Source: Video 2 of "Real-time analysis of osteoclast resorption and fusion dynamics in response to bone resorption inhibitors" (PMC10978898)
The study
The authors grow human osteoclasts from blood CD14+ monocytes, place them on slices of bovine cortical bone, and film them with or without inhibitors of cathepsin K, the main collagen-degrading protease of osteoclasts. T06 (tanshinone IIA sulfonate) is an ectosteric inhibitor meant to block only the collagenase activity; odanacatib blocks the active site.

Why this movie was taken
To compare individual untreated osteoclasts with an osteoclast in 300 nM T06. Green is F-actin (SiR-actin in live cells); red is rhodamine labelling the collagen of the bone surface; yellow is where green and red overlap. Black areas are where the labelled surface has been removed. The file opens with a title card; the clips seem to follow one another with the condition printed above, though only the T06 panel was checked. Confocal, 10x objective, one image every 7 or about 21 min, recordings of 72 h. No clock or scale bar is visible in the frames checked.

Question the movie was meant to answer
How do the shape, position and actin of single osteoclasts, and the excavations they make, change over time without and with the inhibitor?

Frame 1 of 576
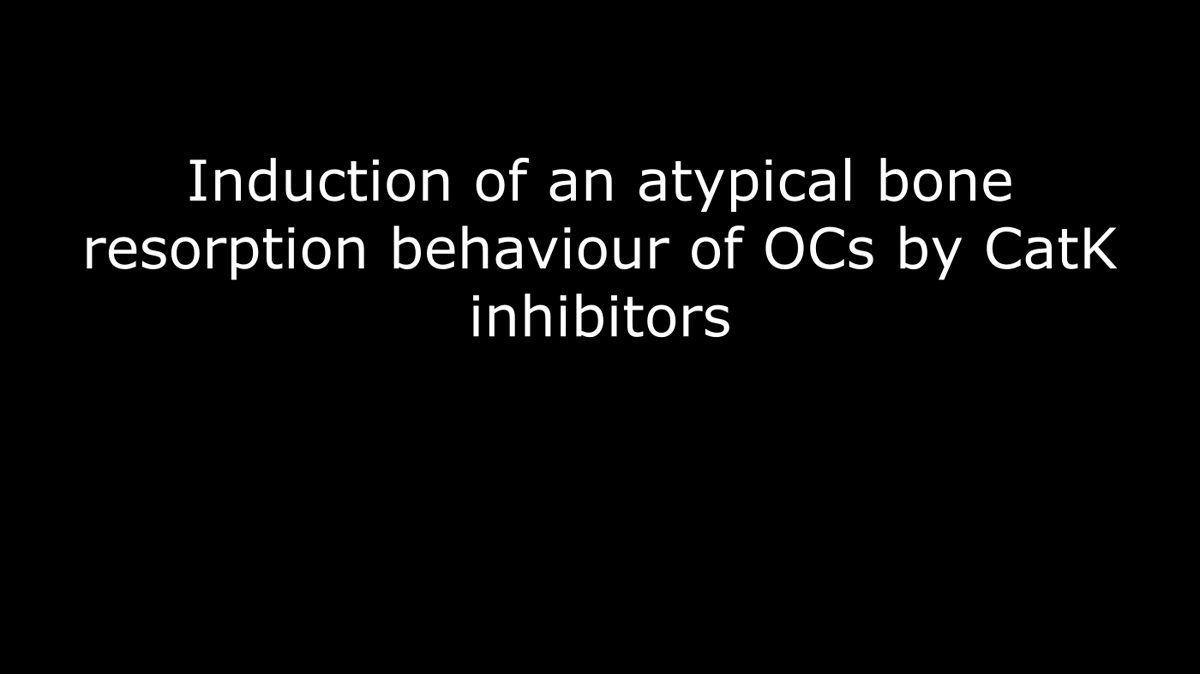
Osteoclasts are large multinucleated cells, here made by fusing human blood monocytes, and their job is to dissolve bone. From other work, a resorbing osteoclast presses a belt of podosome-derived F-actin, the sealing zone, against the bone. Inside that seal its ruffled border pumps in protons and chloride to dissolve mineral and releases cathepsin K to cut the exposed collagen. The balance matters: when collagen removal keeps pace with demineralisation, the cell can keep its seal while moving sideways and carve a long trench; when collagen lags and builds up, resorption tends to stop early, leaving a round pit, and the cell moves on.

The experiment tests that balance. SiR-actin will report the sealing zone and cell outline, while loss of rhodamine-labelled collagen will record where the surface has been excavated. T06 should slow collagen breakdown without blocking cathepsin K's active site, so acid secretion should continue, and any change in actin or path would suggest that undigested collagen feeds back on the cell.

No cell or bone is in view yet: this title card announces "atypical" resorption under cathepsin K inhibitors, which is the authors' conclusion and still has to be judged against the untreated cells.

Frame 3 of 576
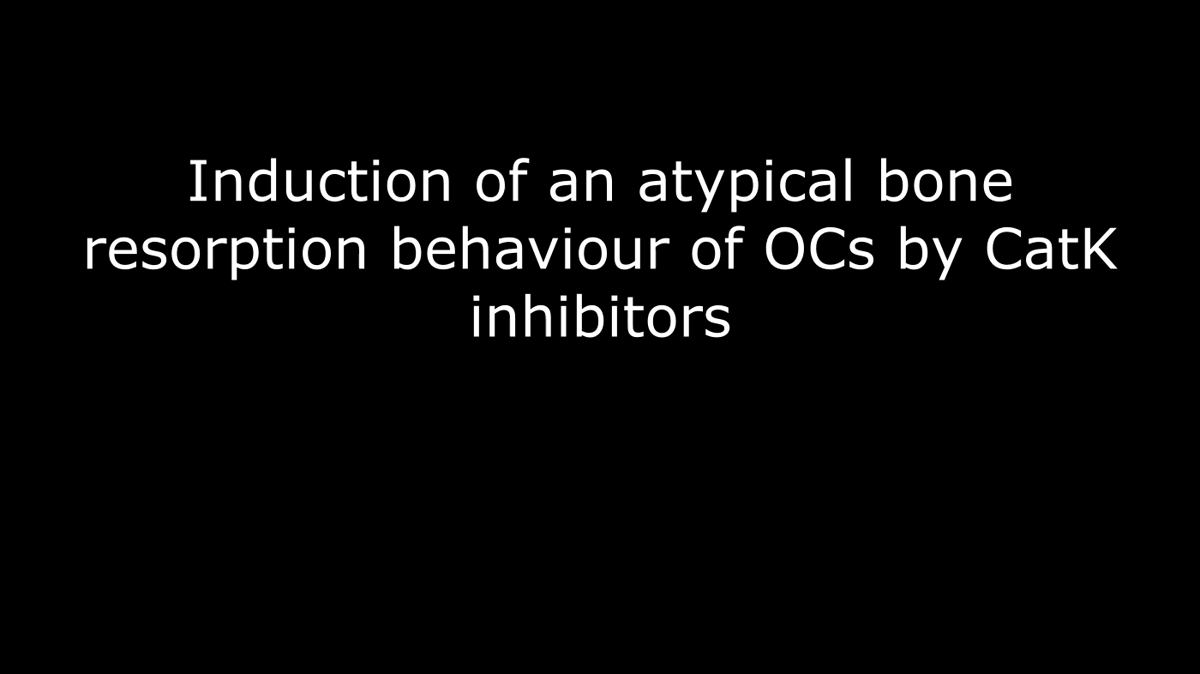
No osteoclast or bone surface has appeared yet; the title card is unchanged, so these frames say nothing about actin, collagen loss or the effect of T06, and the 72 h recordings have not begun to play.

When the untreated cells appear, the useful comparison will be between the sealing zone and the excavation. If the SiR-actin belt travels with a lengthening strip of lost rhodamine-collagen behind it, the cell is resorbing as it moves, as a trench-making osteoclast would. If actin stays put over a rounded patch and then disperses, it is making a pit. Loss of rhodamine reports removal of labelled surface collagen only, so demineralised collagen left in place under T06 could keep its label even while acid secretion continues.

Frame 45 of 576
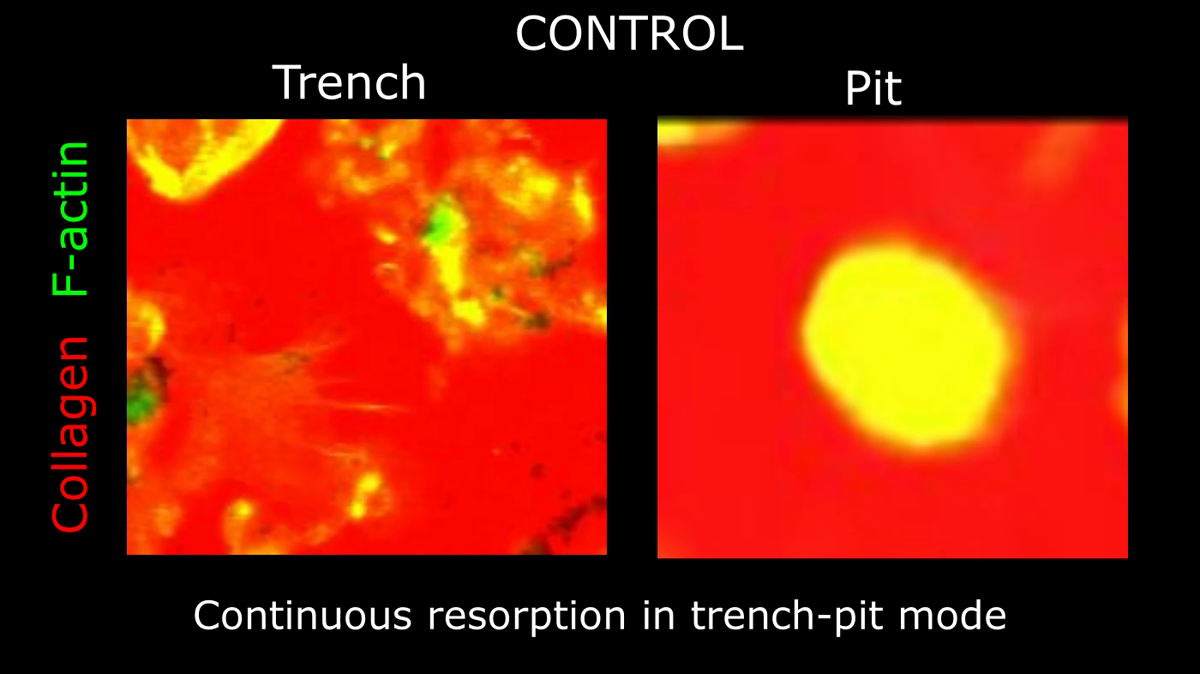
Untreated osteoclasts are now in view on labelled bone, but no clear excavation can be recognised yet. In the panel labelled Trench, rhodamine dims beneath two sites of strong F-actin, one at the field's edge and one within a ragged cell cluster. Early collagen removal could look like this, but the signal is only reduced, to about a quarter of full at the edge site and about half in the cluster, and a thick cell lying over labelled bone could also dim it. Only a loss that stays after the cell leaves would count as resorption. Dark, irregular mottling in the far corner has little actin and keeps more than half its signal, so uneven labelling or surface relief is at least as likely as old excavation. Beside the edge site, a thinly spread cell extends fine actin processes over intact collagen, either exploring the surface or trailing retraction fibres.

In the Pit panel, a compact oval cell has strong F-actin over collagen that is still labelled, so no excavation shows yet. The signal is too saturated to tell a sealing ring from a filled actin patch. "Trench" and "pit" are still the authors' labels, since this first view cannot show whether actin travels with collagen loss.

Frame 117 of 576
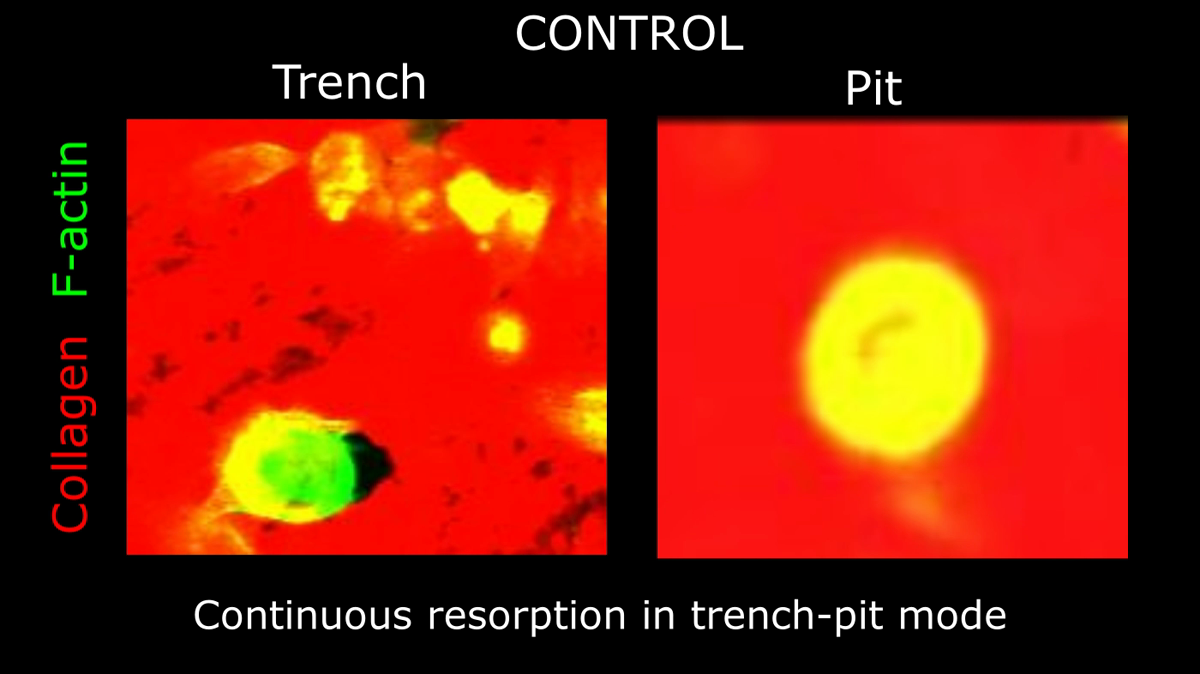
An untreated osteoclast has settled, begun resorbing and turned its first round excavation into the start of a trench. The thinly spread cell appears to draw in over about an hour, trailing a taut tether, and rounds up around ringed F-actin over intact collagen. About three hours into the recording, rhodamine-collagen begins to disappear beneath its centre while short actin processes still radiate around it. The cell then shifts sideways: its leading actin crescent lies over labelled collagen, its rear over cleared bone, and a widening actin-free cavity opens behind. Removal is therefore keeping up with movement, presumably because cathepsin K clears collagen as acid exposes it. In other cultures of human osteoclasts, most trenches likewise start as pits (PMC5482982).

The pit-panel cell becomes more compact but stays put over labelled collagen; its faint central actin dimming comes and goes, so excavation is not yet shown.

The two dim sites under other cells regain their rhodamine as those cells shift, so neither was a lasting excavation. Mottled patches also darken and fade without actin-rich cells above them, which fits uneven surface or focus rather than resorption.

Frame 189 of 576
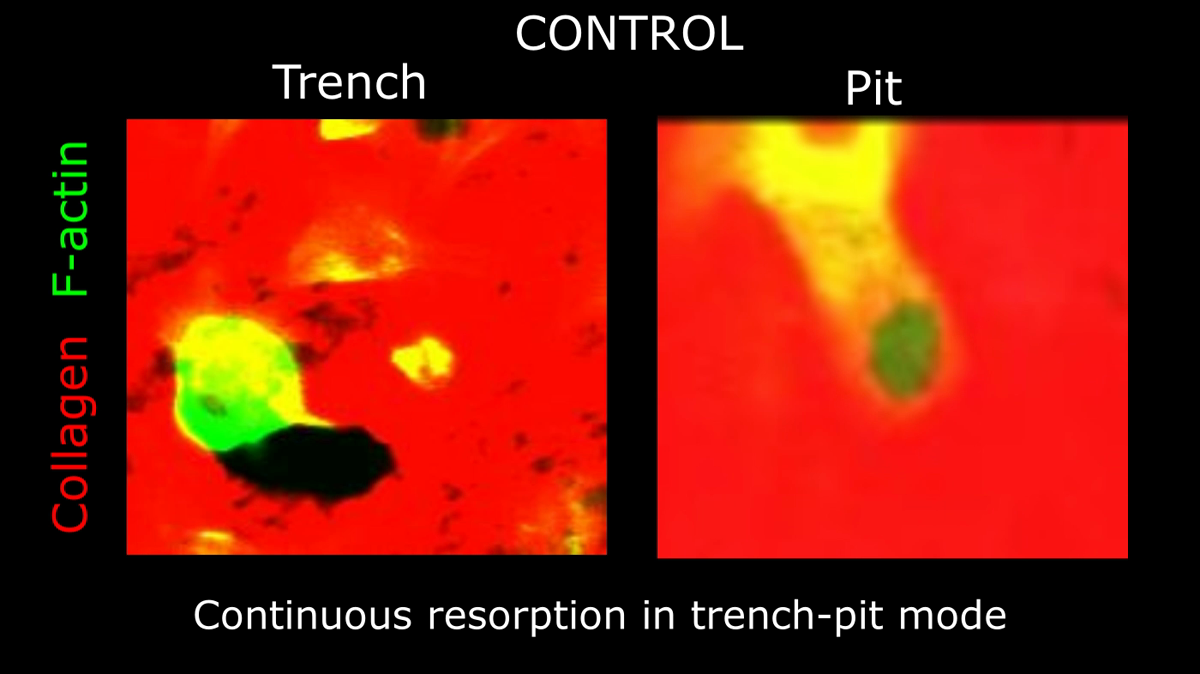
The trench-making osteoclast keeps removing collagen as it moves, then turns. For about nine hours the cavity behind it barely grows, while a lobe of its F-actin lingers over cleared bone. The cell then withdraws and swings toward the side of the cavity, exposing an elongated, actin-free trench about three times the area cleared at the start of this stretch. Its front now lies over labelled collagen and its rear over cleared bone, with a thin tail along the rim. This supports collagen clearance keeping pace with migration, though the turn shows the path is not fixed.

The pit cell behaves differently: its body moves off over intact collagen, and within about three hours a small round excavation comes into view at its rear, then hardly widens. A tail still reaches the pit, where F-actin persists, perhaps as a residual attachment or weak resorption site. The dim actin centre travelled away with the body instead of staying over the pit, so it probably belongs to the cell's own actin ring and does not date the excavation. Collagen there still read as labelled until the body's edge passed, but the cell's saturated signal may have hidden an earlier loss, so the pit could have been drilled before or during departure. The departing body keeps an actin-poor centre, possibly a ring around a new site, but no collagen loss shows there yet.

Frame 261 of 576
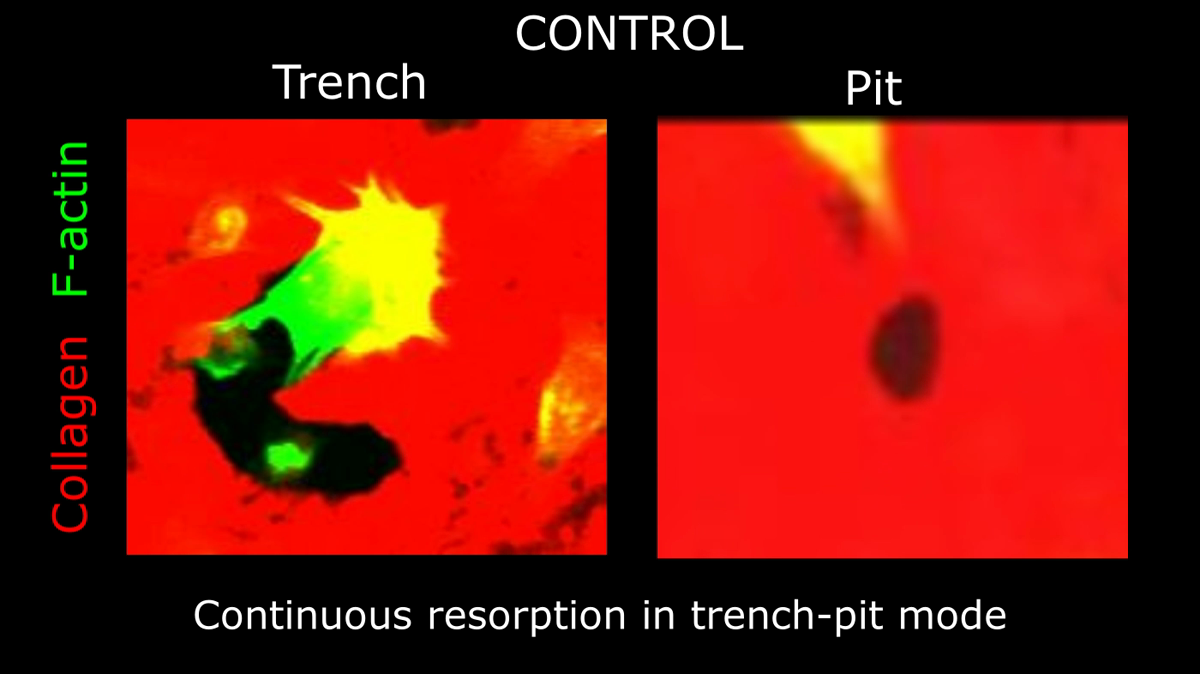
The trench-making osteoclast continues its turn, bending the excavation into a hook as its body advances over labelled collagen. Its rear draws out into actin-rich strands that span cleared bone and reach the rim, probably retraction fibres still under tension. Its front changes from rounded to spiky, suggesting looser spreading as it advances. The cleared bone nearly doubles in area, and part of the new stretch was cell-free, labelled collagen at the start, so this is fresh removal and not only old work being uncovered.

Smaller cells touch the osteoclast without clear fusion. One compact cell hugs its flank, vanishes from there, and in the very next image a cell of similar size sits in the trench; it more likely detached and moved than fused, though identity cannot be proved across the gap. Its actin in the trench need not mean resorption.

The pit cell withdraws its actin stepwise without widening the pit, favouring residual attachment over continued resorption there. A smaller, fainter patch of collagen loss appears beneath its retreating tail, where the overlap signal had already shifted toward actin, so the cell may have briefly resorbed again. The pit retains some rhodamine signal, so collagen removal may be incomplete.

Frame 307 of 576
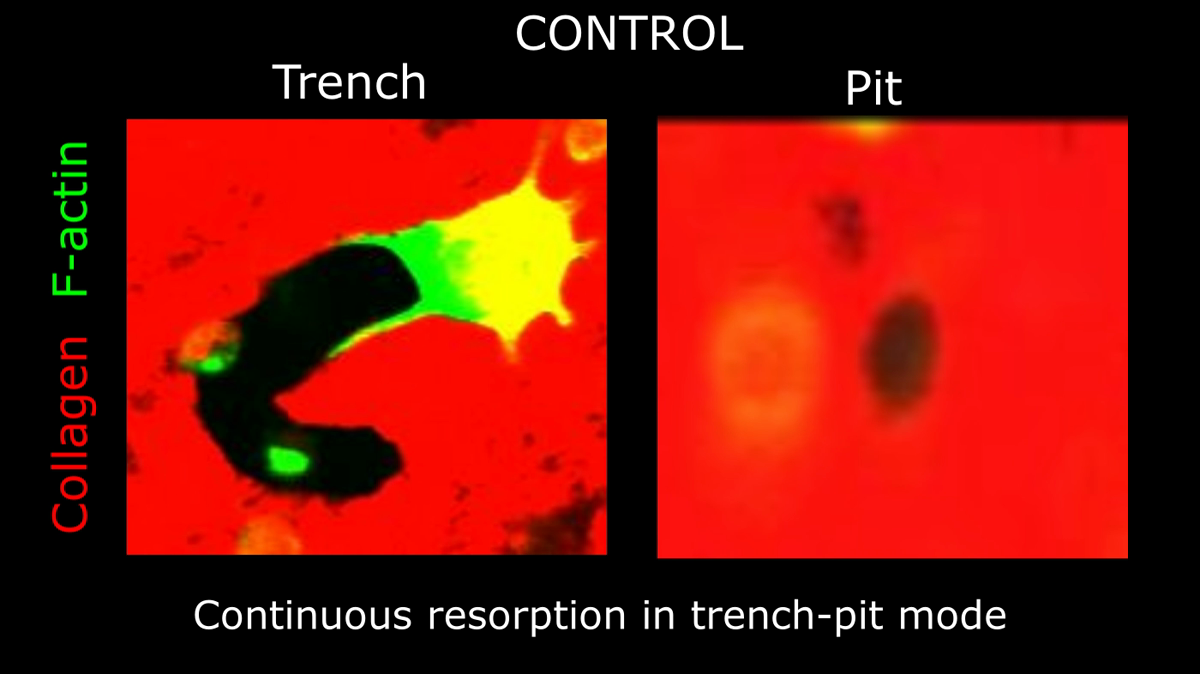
The trench-making osteoclast is now resorbing steadily as it moves, straightening its course and adding a long arm to the hook. Beneath it, the border between cleared and labelled bone advances with the cell into collagen that still carried rhodamine at the start, and the cleared area grows by about two fifths in some 12 h. The older trench walls barely change, so collagen loss stays confined beneath this cell, and the small actin-rich cell left in the trench does not widen it.

The rear forms a concave margin held by actin arms along both rims; a strand across the cavity thins and is gone by the end, probably as adhesions release. Spiky protrusions lead over intact collagen.

The pit cell's tail almost leaves the view, while both cleared patches persist without clear growth, as expected once resorption stops. A rounded, weakly actin-labelled cell appears beside the pit without visible excavation.

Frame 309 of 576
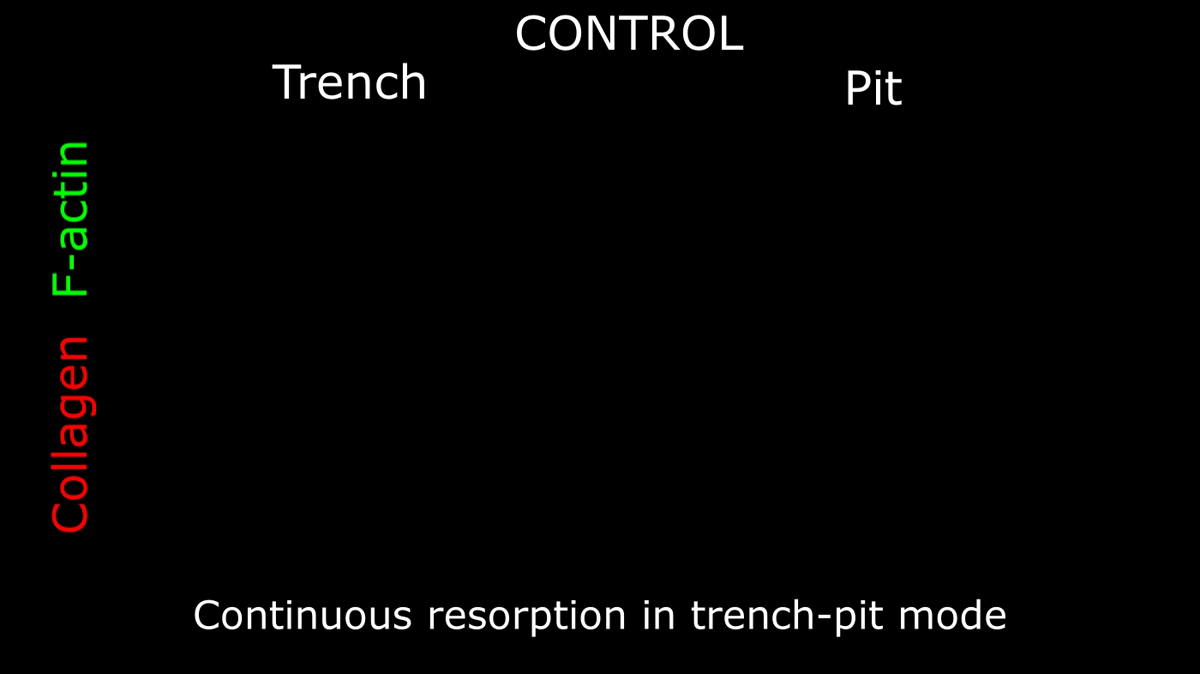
The untreated recordings end here with the trench-making osteoclast still polarised: its F-actin-rich body lies over labelled collagen and its concave rear still grips both rims. Nothing shows that it had finished, so the hooked trench is a minimum length, cut off by the end of the clip. In the last image a small cell has left the trench wall, or nearly so, without visibly enlarging the cavity, which fits a mobile, non-resorbing neighbour, perhaps an unfused precursor. A dark patch also appears beside the osteoclast's leading side; a similar patch next to the front earlier vanished by the next image, so a passing cell or brief loss of focus is likelier than collagen loss.

The pit and its smaller companion stay essentially the same size after their maker's departure. The baseline for T06 is therefore one cell that couples collagen removal to movement and another that excavates briefly and relocates. Two selected cells cannot show how common either behaviour is.

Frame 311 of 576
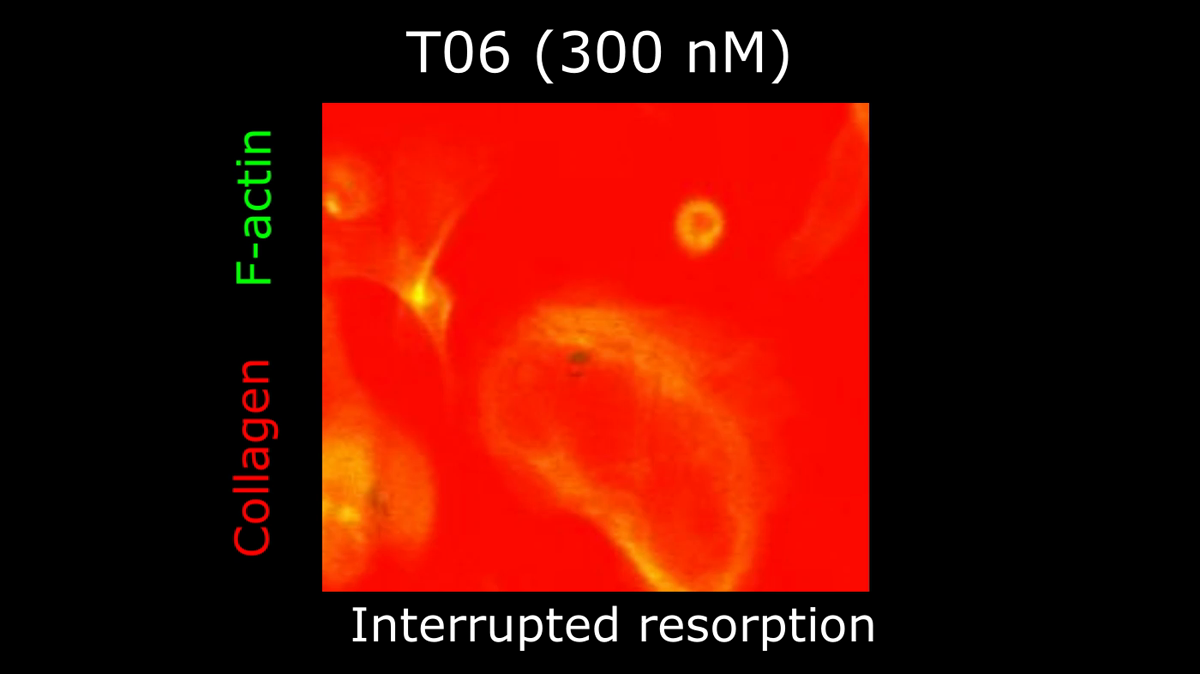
Under T06, a large osteoclast begins the clip spread over collagen that is still almost fully labelled, so little or no excavation has been made here yet. Its F-actin forms a broad, uneven band around an actin-poor centre. That looks more like the peripheral podosome belt of a spread cell than a compact sealing zone, though a large or still-forming seal is possible. Two tiny dark spots lie just inside the band, and another lies beneath an actin-rich cell at the field's edge. They could be the first collagen loss or natural openings in the bone, such as osteocyte lacunae; only growth would tell. The small ringed cell nearby is probably an unfused precursor, its cortical actin outlining a rounded body.

These opening frames repeat a single image, so they say nothing yet about whether the cell is moving. "Interrupted resorption" is the authors' reading; to support it, this cell must start excavating, stop, and perhaps restart. Actin brightness should not be compared with the controls, because the rhodamine is near saturation here.

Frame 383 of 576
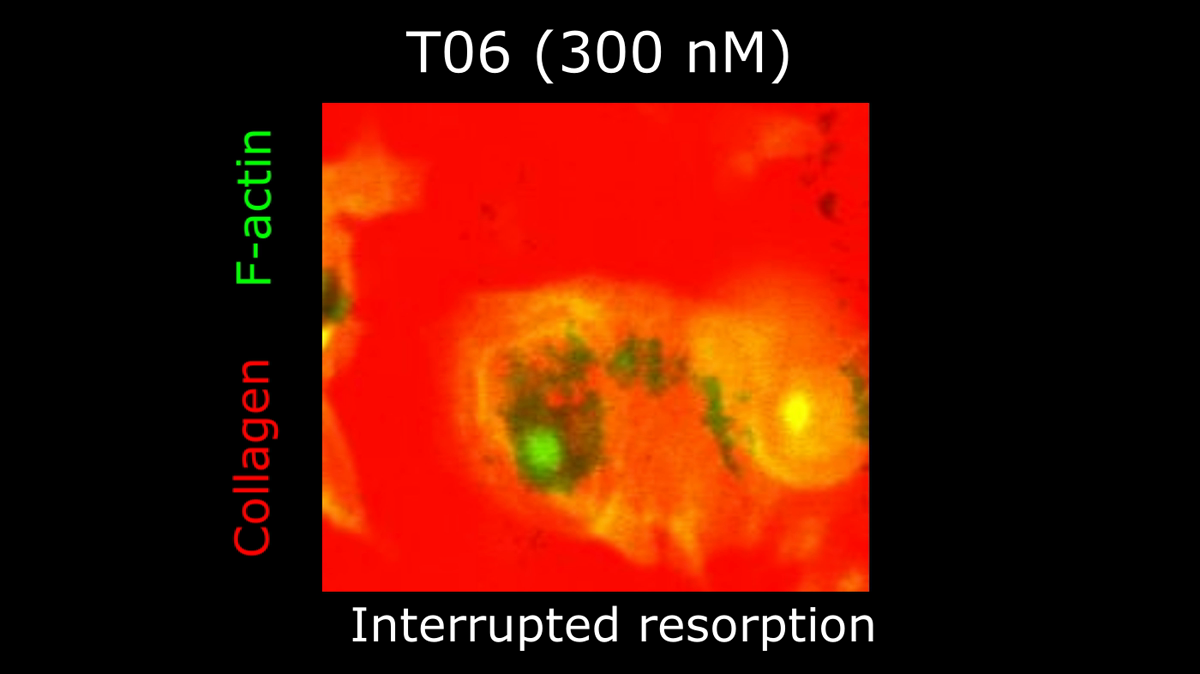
Under T06, the large osteoclast starts excavating but stays put, removing collagen in separate, ragged patches rather than advancing a single front. One of the two original spots widens and a thin arc of loss opens along the same flank, just inside the actin band. These merge into a pit enclosing islands of labelled collagen, while a narrow streak opens on the opposite flank and patches later form between them. Collagenolysis is therefore not abolished; incomplete inhibition, or collagen clearing unevenly under a broad, shifting seal, could explain the patchiness.

About 17 h into the clip, F-actin starts to concentrate into a bright focus within the pit. It stands out against the rest of the cleared area, so it is more than actin unmasked by rhodamine loss. In untreated pit-making osteoclasts, ruffled-border actin brightens inside the sealing zone in this way (PMC5482982), so this is probably a compact resorption apparatus.

A rounded cell with its own actin focus now abuts or overlaps the osteoclast; fusion is unproven. Its arrival beside the streak cannot explain the earlier loss there. At the field's edge the first dark spot fades, but another actin-rich cell opens a small patch elsewhere that stays dark even when its actin briefly withdraws, so it probably excavates too. No interruption of the large cell is evident yet.

